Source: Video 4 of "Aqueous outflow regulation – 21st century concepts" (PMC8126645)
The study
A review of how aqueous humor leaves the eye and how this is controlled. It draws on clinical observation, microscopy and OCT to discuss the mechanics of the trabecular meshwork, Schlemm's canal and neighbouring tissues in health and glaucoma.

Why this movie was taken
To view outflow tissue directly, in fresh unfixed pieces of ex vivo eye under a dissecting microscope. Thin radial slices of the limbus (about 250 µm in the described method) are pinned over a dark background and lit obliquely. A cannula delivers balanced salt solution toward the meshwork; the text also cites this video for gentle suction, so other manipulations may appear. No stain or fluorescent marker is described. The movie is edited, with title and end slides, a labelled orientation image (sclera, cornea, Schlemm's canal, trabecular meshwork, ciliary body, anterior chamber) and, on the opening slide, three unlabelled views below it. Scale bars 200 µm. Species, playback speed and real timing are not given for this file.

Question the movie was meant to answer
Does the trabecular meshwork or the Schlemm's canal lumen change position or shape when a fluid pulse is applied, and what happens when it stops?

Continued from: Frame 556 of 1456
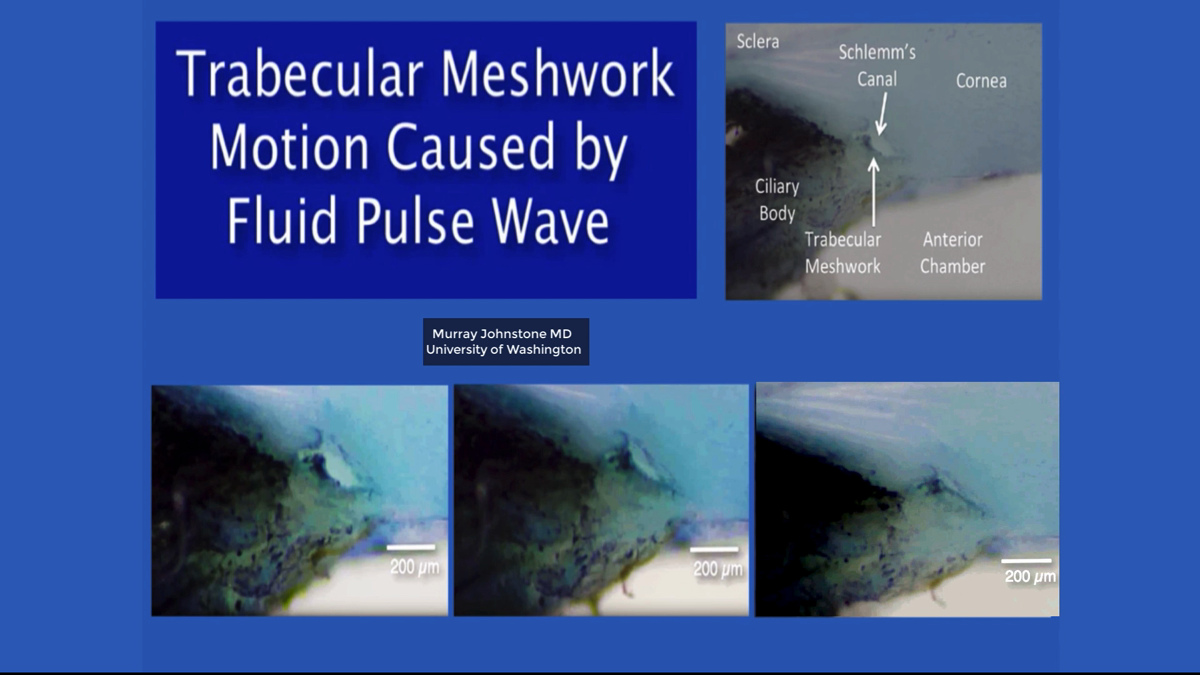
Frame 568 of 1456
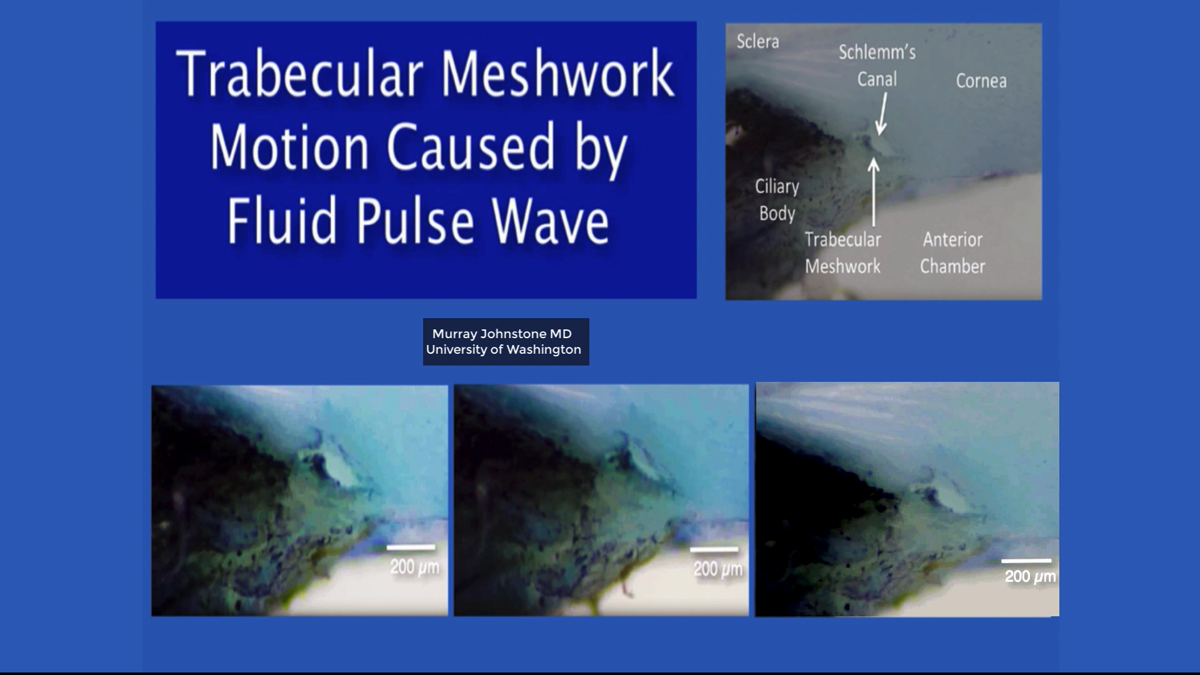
Schlemm's canal has reopened from a slit to a tapered lumen about 65 to 70 µm wide at mid-canal, with the meshwork's inner wall back in its inward position. The brown-pigmented chamber-side tissue has moved in the opposite direction, toward the canal, and the loose strand is hidden again. Near the corneal attachment the tissue has shifted only about 20 µm, so the inner wall probably swings about that anchored end as well as bowing between its margins. The corneoscleral wall keeps its shape.

This reopening falls between frames 565 and 568, about 105 frames after the last. The shorter spacing comes from the brief hold of the open picture at the start of this pass; every other position was held as before. The return is again a single step to the same open picture, so it is the clip restarting rather than the release of a new pulse. If a real release followed the slit, stretched beams and attachments would be the likely source of recoil, but none is recorded here.

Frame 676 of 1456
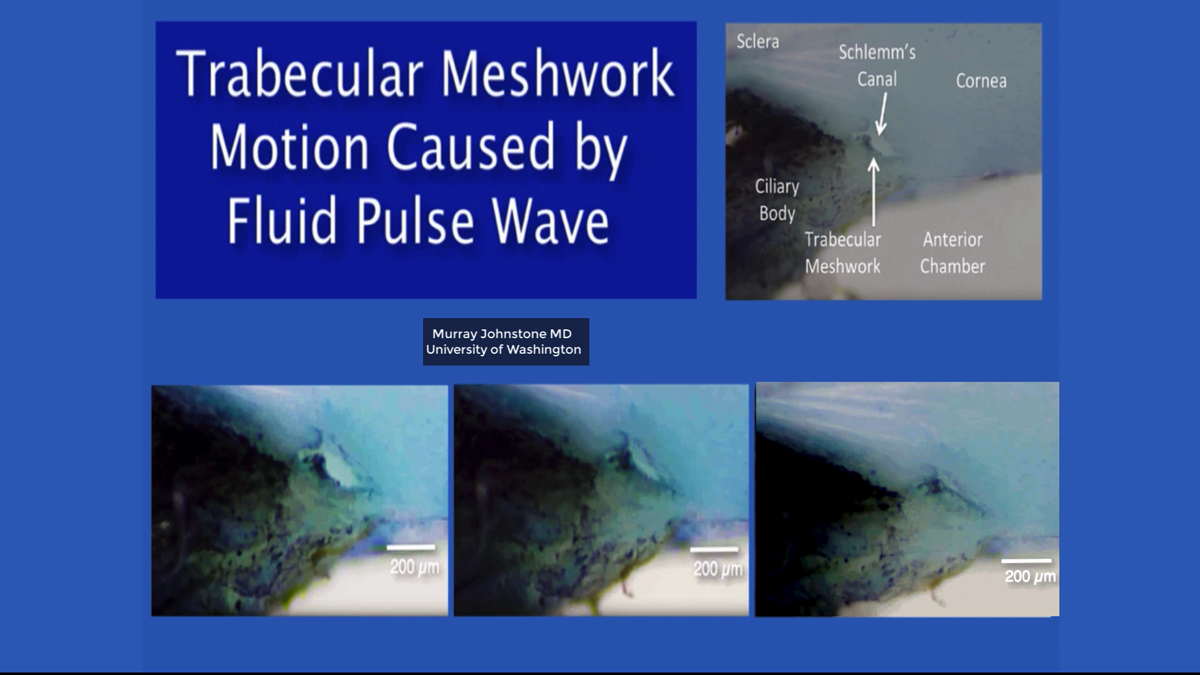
The trabecular meshwork's inner wall moves outward again and takes Schlemm's canal from an open lumen to a thin slit. The lumen is still wide through frame 604 and about 48 µm at frame 622. It falls to about half its open width by frame 640, then below about 20 µm at frame 649, and from frame 670 the inner wall lies almost against the corneoscleral wall. The strand emerges from about frame 610 as the brown chamber-side tissue begins to move toward the chamber, away from the inner wall.

The canal stays open longer than in the preceding cycle only because the fully open picture is held for its usual 20 frames or so, where last time it was cut to about 6. The positions and their order are otherwise identical, so the timing says nothing about when fluid arrived or how long the beams resisted it. The inner wall, the chamber-side tissue and the pale object on the chamber side all end where they did before, as they must in a replay, so the shared end point is not separate evidence for a mechanical limit.

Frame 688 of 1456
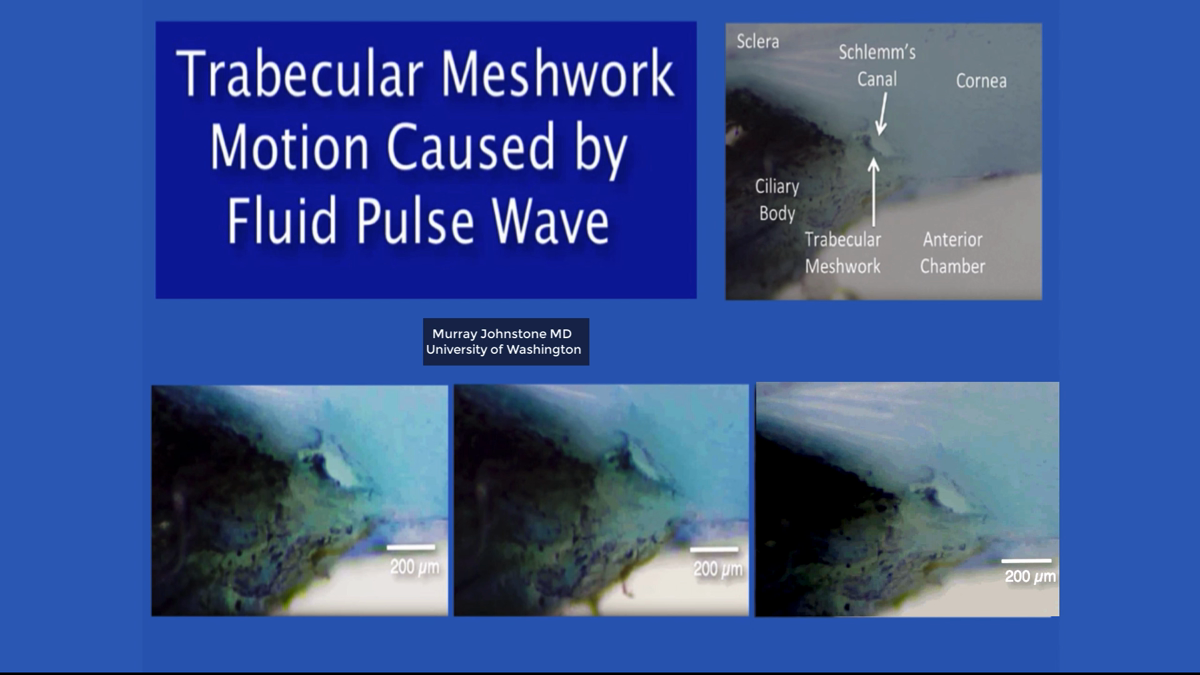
Schlemm's canal reopens from a slit to a tapered lumen about 65 to 70 µm wide at mid-canal. The inner wall and its pigmented tissue come away from the corneoscleral wall, while the corneal end hardly separates, as expected of a sheet anchored there. The brown-pigmented chamber-side tissue moves back toward the canal, hiding the strand, so the exposed face of the meshwork narrows again. The outer wall and the ciliary body's outer border again stay nearly still.

The open shape is the same picture as the earlier openings, restored in one step about 120 frames after the last, so the clip has restarted. It is consistent with a position set by elastic beams and attachments at low load. If the load had truly ended, stretched collagen and elastin would probably drive the return, but the movie has not yet shown any position between the slit and the open canal on the way back, so recoil is still unproven.

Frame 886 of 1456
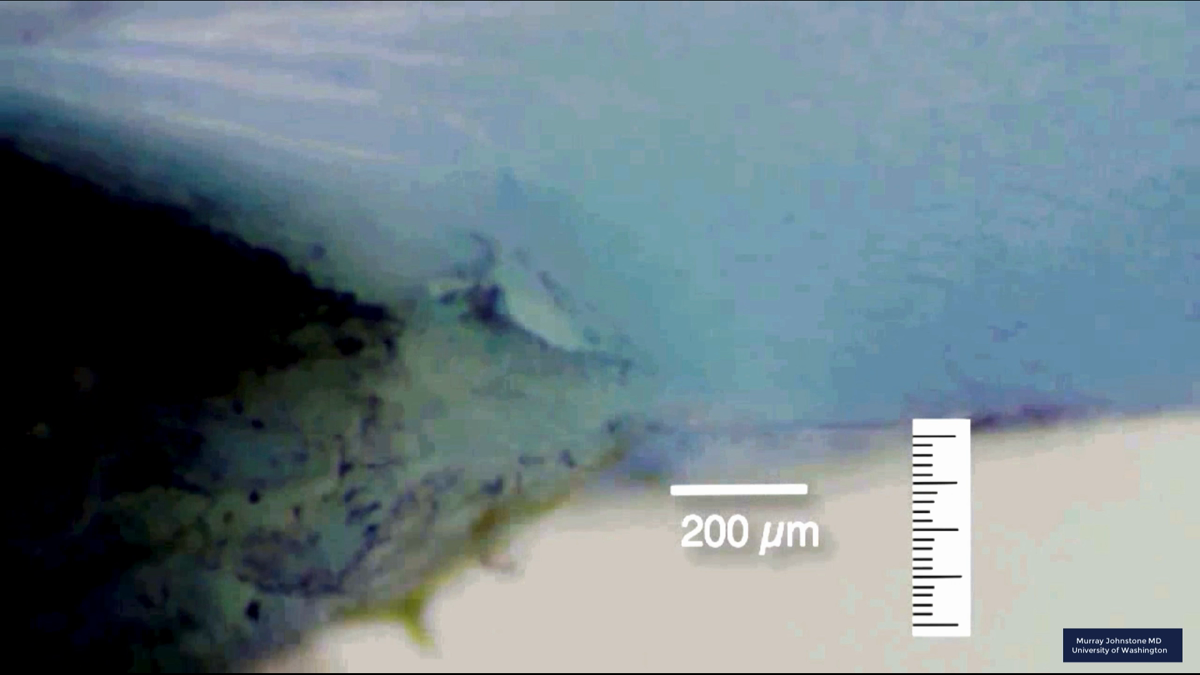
Schlemm's canal goes through another closure and reopening, and is partly narrowed at the end. In the small clip the inner wall advances from frame 709, leaves a thin slit by frame 790 and is back in the open position at frame 808, the same pictures replayed once more. An enlarged view of the same slice then starts near frame 859 with the canal fully open, and by frame 886 the inner wall has moved part of the way outward, leaving a lumen that tapers toward the cornea and is about 50 µm wide at mid-canal.

At the ciliary end, darkly pigmented tissue projects from the inner wall toward the outer wall, between the main lumen and the small pale gap. In this partly narrowed state a faint link seems to join it to the outer wall. It could be overlying tissue on the cut face, or one of the cylindrical connections that other work describes running from the inner wall to flaps and septa on the outer wall (PMC9289287). Such a connection might help the walls move together.

The chamber-facing edge shows short projecting strands, in keeping with a meshwork that is already partly displaced. No cannula is visible in the enlarged view.

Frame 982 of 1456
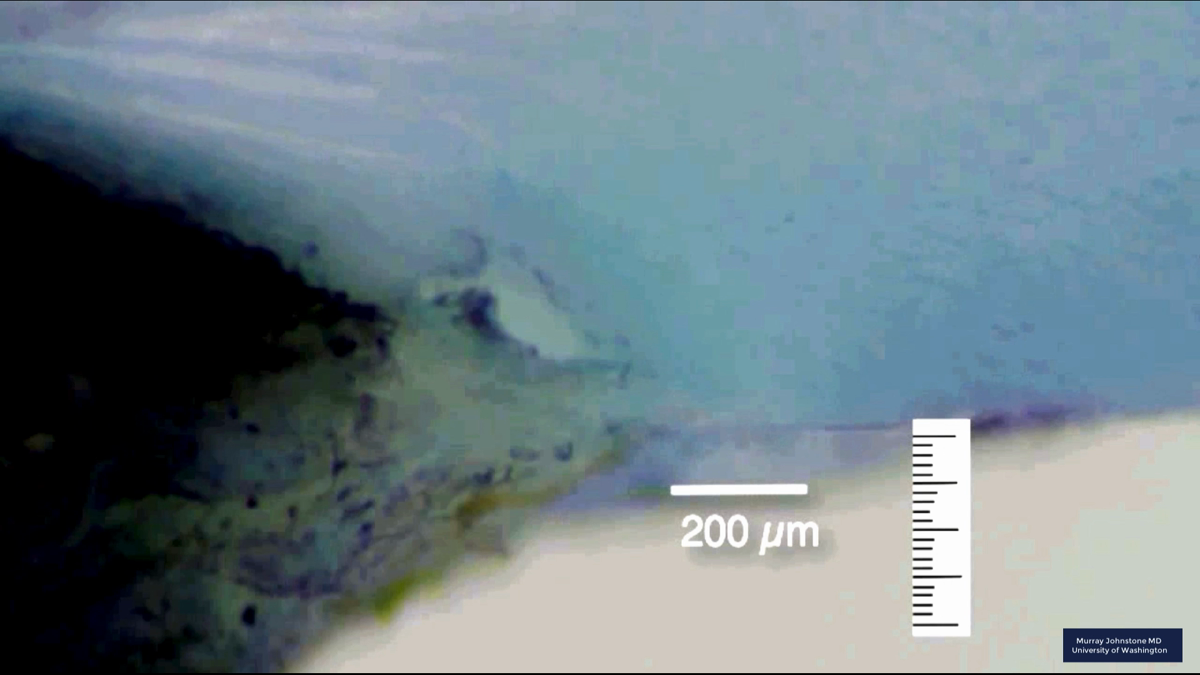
The trabecular meshwork's inner wall closes Schlemm's canal, and then the canal is open again. The inner wall holds at first, moves outward after frame 902 and leaves only a slit by frame 950. By about frame 966 the lumen is open, wider than at the start, and it stays so. The return is one step with no position in between, and it restores the open picture seen earlier, so it is most likely the clip restarting.

Brown tissue and pigmented spots on the chamber side of the cut face move the opposite way, by about 30 to 45 µm toward the chamber during closure, and they return on reopening. The cut face therefore widens as the canal closes. Fluid may be spreading the beams apart, though tilting of the slice could mimic this.

The dark tissue at the ciliary end overlaps the outer wall as the canal closes, but in the open canal a pale gap of roughly 15 µm separates them. It is therefore probably a pigmented projection of the inner wall and does not visibly tether the two walls. A pale, blunt object enters the chamber during closure and abuts the meshwork near its ciliary side at the slit stage. It is probably the cannula, which would support an applied pulse, although it may also press on the tissue directly.

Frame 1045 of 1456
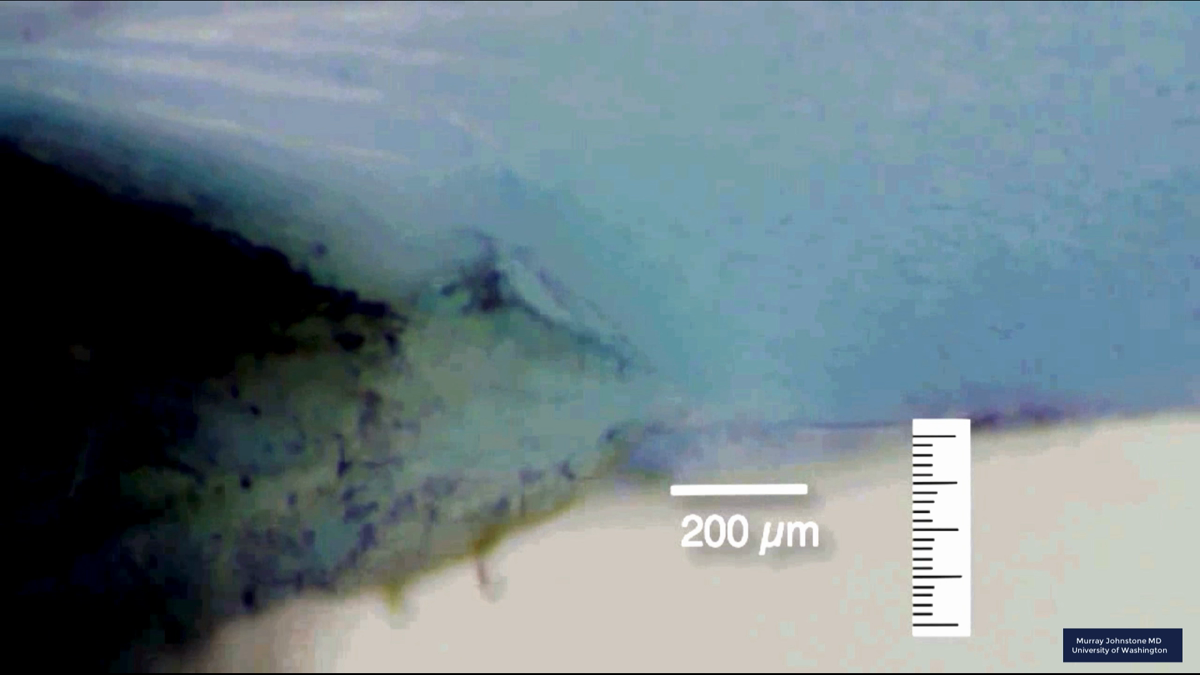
The trabecular meshwork's inner wall is being displaced outward again, and Schlemm's canal has lost about three-quarters of its width without closing. At mid-canal the lumen is about 65 to 70 µm at frame 982, 57 µm at frame 1003, 48 µm at frame 1024 and 35 µm at frame 1042, and it falls below about 20 µm at frame 1045, while the corneoscleral wall is nearly fixed. The small gap at the ciliary end narrows as well. The dark tissue beside it starts out separated from the outer wall by a pale gap and overlaps that wall from about frame 1027, so it seems to be carried outward on the inner wall rather than slackening as a link between the walls.

The meshwork does not deform evenly. The brown chamber-side rim first moves slightly outward and then, from frame 1006, about 40 to 45 µm toward the chamber, so the tissue between it and the inner wall widens. Spots toward the ciliary side move outward by up to about 30 µm, and a loose strand is exposed. Fluid may spread some beams and compress others, but slice tilting is at least as likely, because blurred deeper tissue recedes as the rim advances.

A pale body, probably the cannula, appears on the chamber side from about frame 1027, as the larger movements begin.

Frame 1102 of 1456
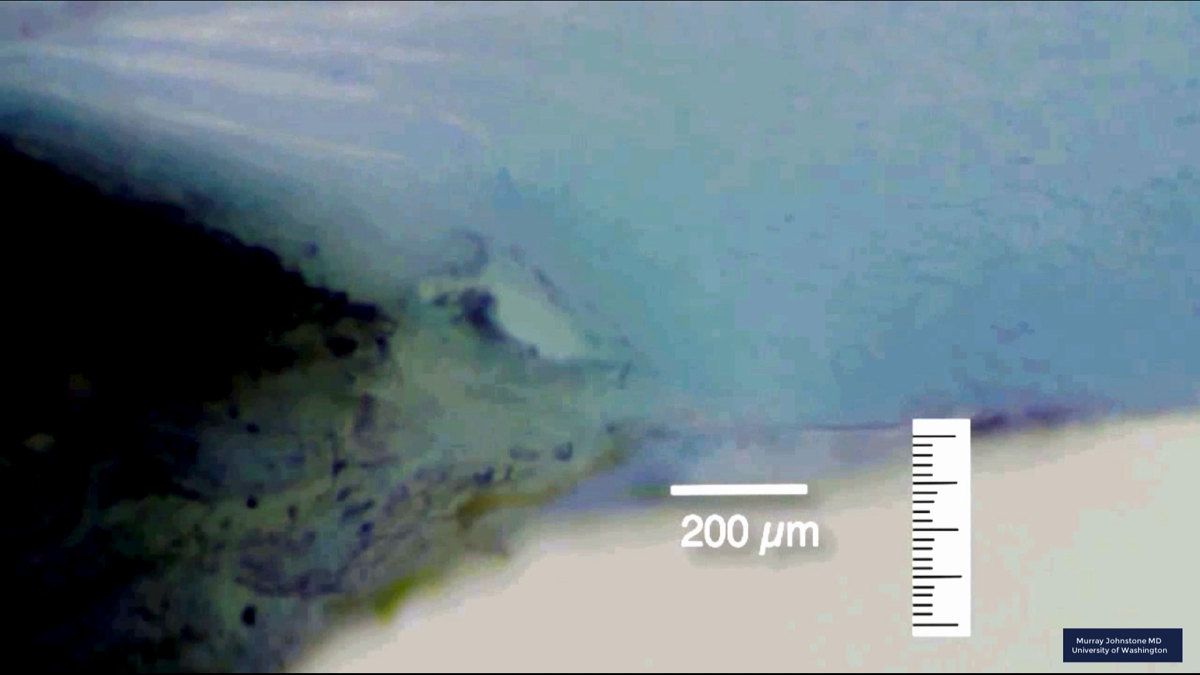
Schlemm's canal finishes closing and then reopens widely. The inner wall changes little through frame 1064, leaves only a slit by frame 1073 and holds there to frame 1083. By frame 1093 the lumen is roughly 60 to 70 µm wide, and it is unchanged at frame 1102. The dark tissue at the ciliary end, pressed against the outer wall at closure, is clear of it once the canal is open, with a pale gap between them. It does not draw out, so it gives no sign of a flexible link.

The brown chamber-side rim moves about 15 µm farther toward the chamber as closure completes, then more than 50 µm back toward the inner wall on reopening. These opposing movements narrow the tissue between them, perhaps as fluid drains or the slice untilts, and blurred deeper tissue shows beyond the rim again.

The pale object in the chamber abuts the meshwork near its ciliary side at closure and is gone on reopening. If it is the cannula, it marks when the load was on. The reopening, however, is a single step to the same open picture that began the closure. The clip has restarted, so neither withdrawal of the load nor the tissue's recoil has been recorded.

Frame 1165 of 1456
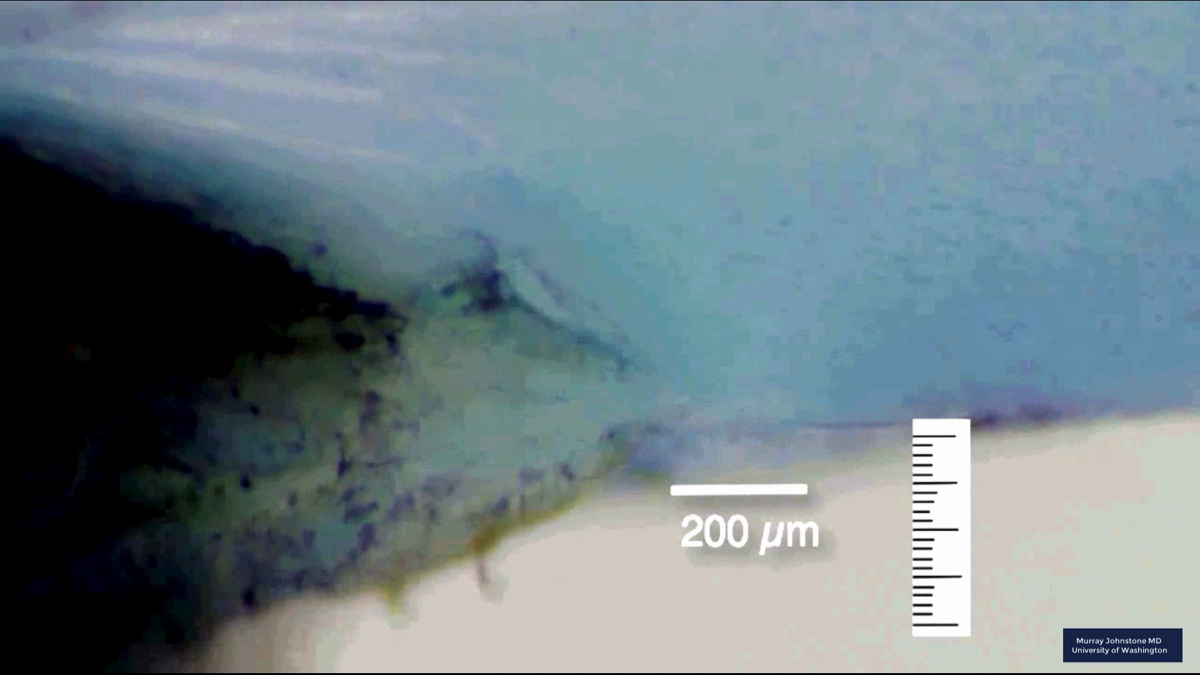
The trabecular meshwork is being displaced again, and its inner wall and chamber-side tissue move over the same period. By frame 1133 the inner wall has already advanced about 20 µm, taking roughly a third of Schlemm's canal's width, while loose strands are being bared on the chamber side. It then closes further on the almost fixed corneoscleral wall, to about half the open width by frame 1147 and to a quarter by frame 1165. The dark tissue at the ciliary end meets the outer wall as the gap beside it shrinks.

There is thus no clear lag between the two sides, and the order of movement cannot show where the load enters. Better evidence comes from the chamber: a pale body, probably the cannula, appears beside the meshwork from about frame 1147, and nearby ciliary-side spots shift outward. The brown rim closer to the cornea moves about 35 to 45 µm toward the chamber from its frame 1125 position's outward starting point, so the face widens, by fluid spread or slice tilting.

Frame 1165 matches the state 120 frames earlier, so this is a replay and adds no independent repeat.

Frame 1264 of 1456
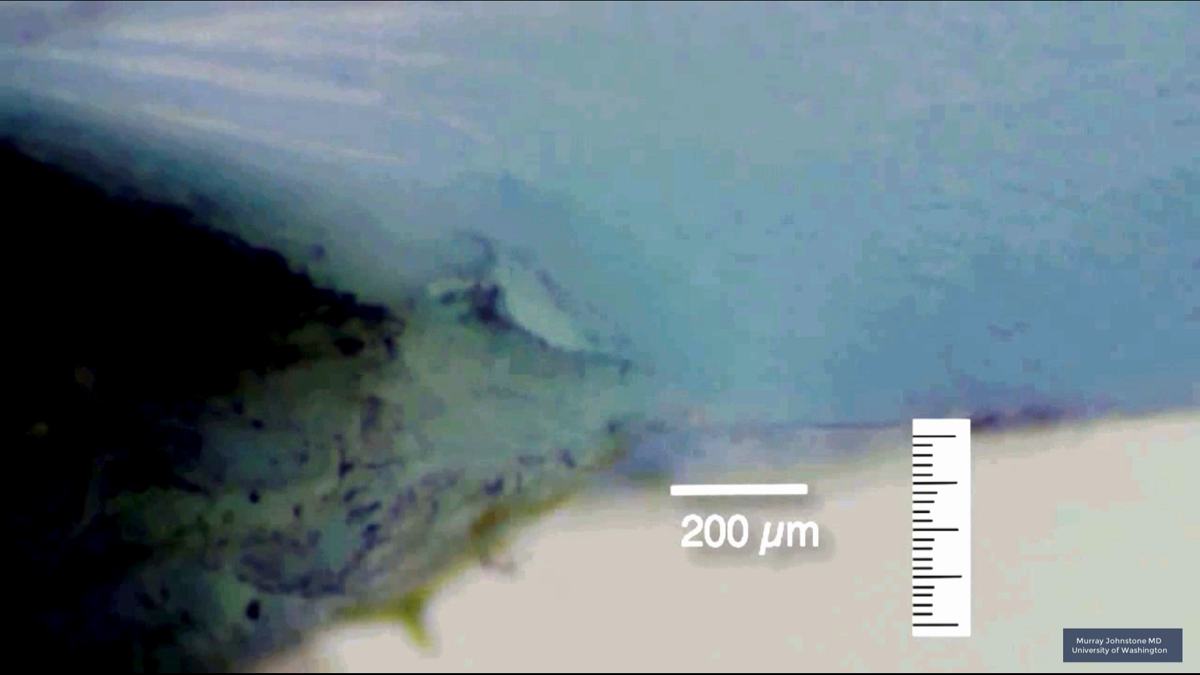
The trabecular meshwork's inner wall finishes closing Schlemm's canal, the canal is open again in the next step, and another outward displacement begins. The lumen changes little through frame 1181, is a slit by frame 1198, and is wide open by frame 1215. It then narrows step by step to roughly 50 µm by frame 1264. The dark tissue at the ciliary end is clear of the outer wall while the canal is widest and joined to it only by a faint link at frame 1264.

The brown rim on the meshwork's chamber side shifts outward as the canal opens and back toward the chamber as it narrows, opposite to the inner wall. Blurred tissue appears beyond it at frame 1215 and recedes as the loose strands re-emerge, so deeper tissue probably slides behind the cut face. The slice may tilt, or fluid may spread its beams.

The pale object in the chamber at closure, gone on reopening, again suggests a cannula. Elastic recoil remains plausible, but the open picture is the same one as in each earlier pass, about 120 frames apart, so the clip has restarted and no return movement is recorded.

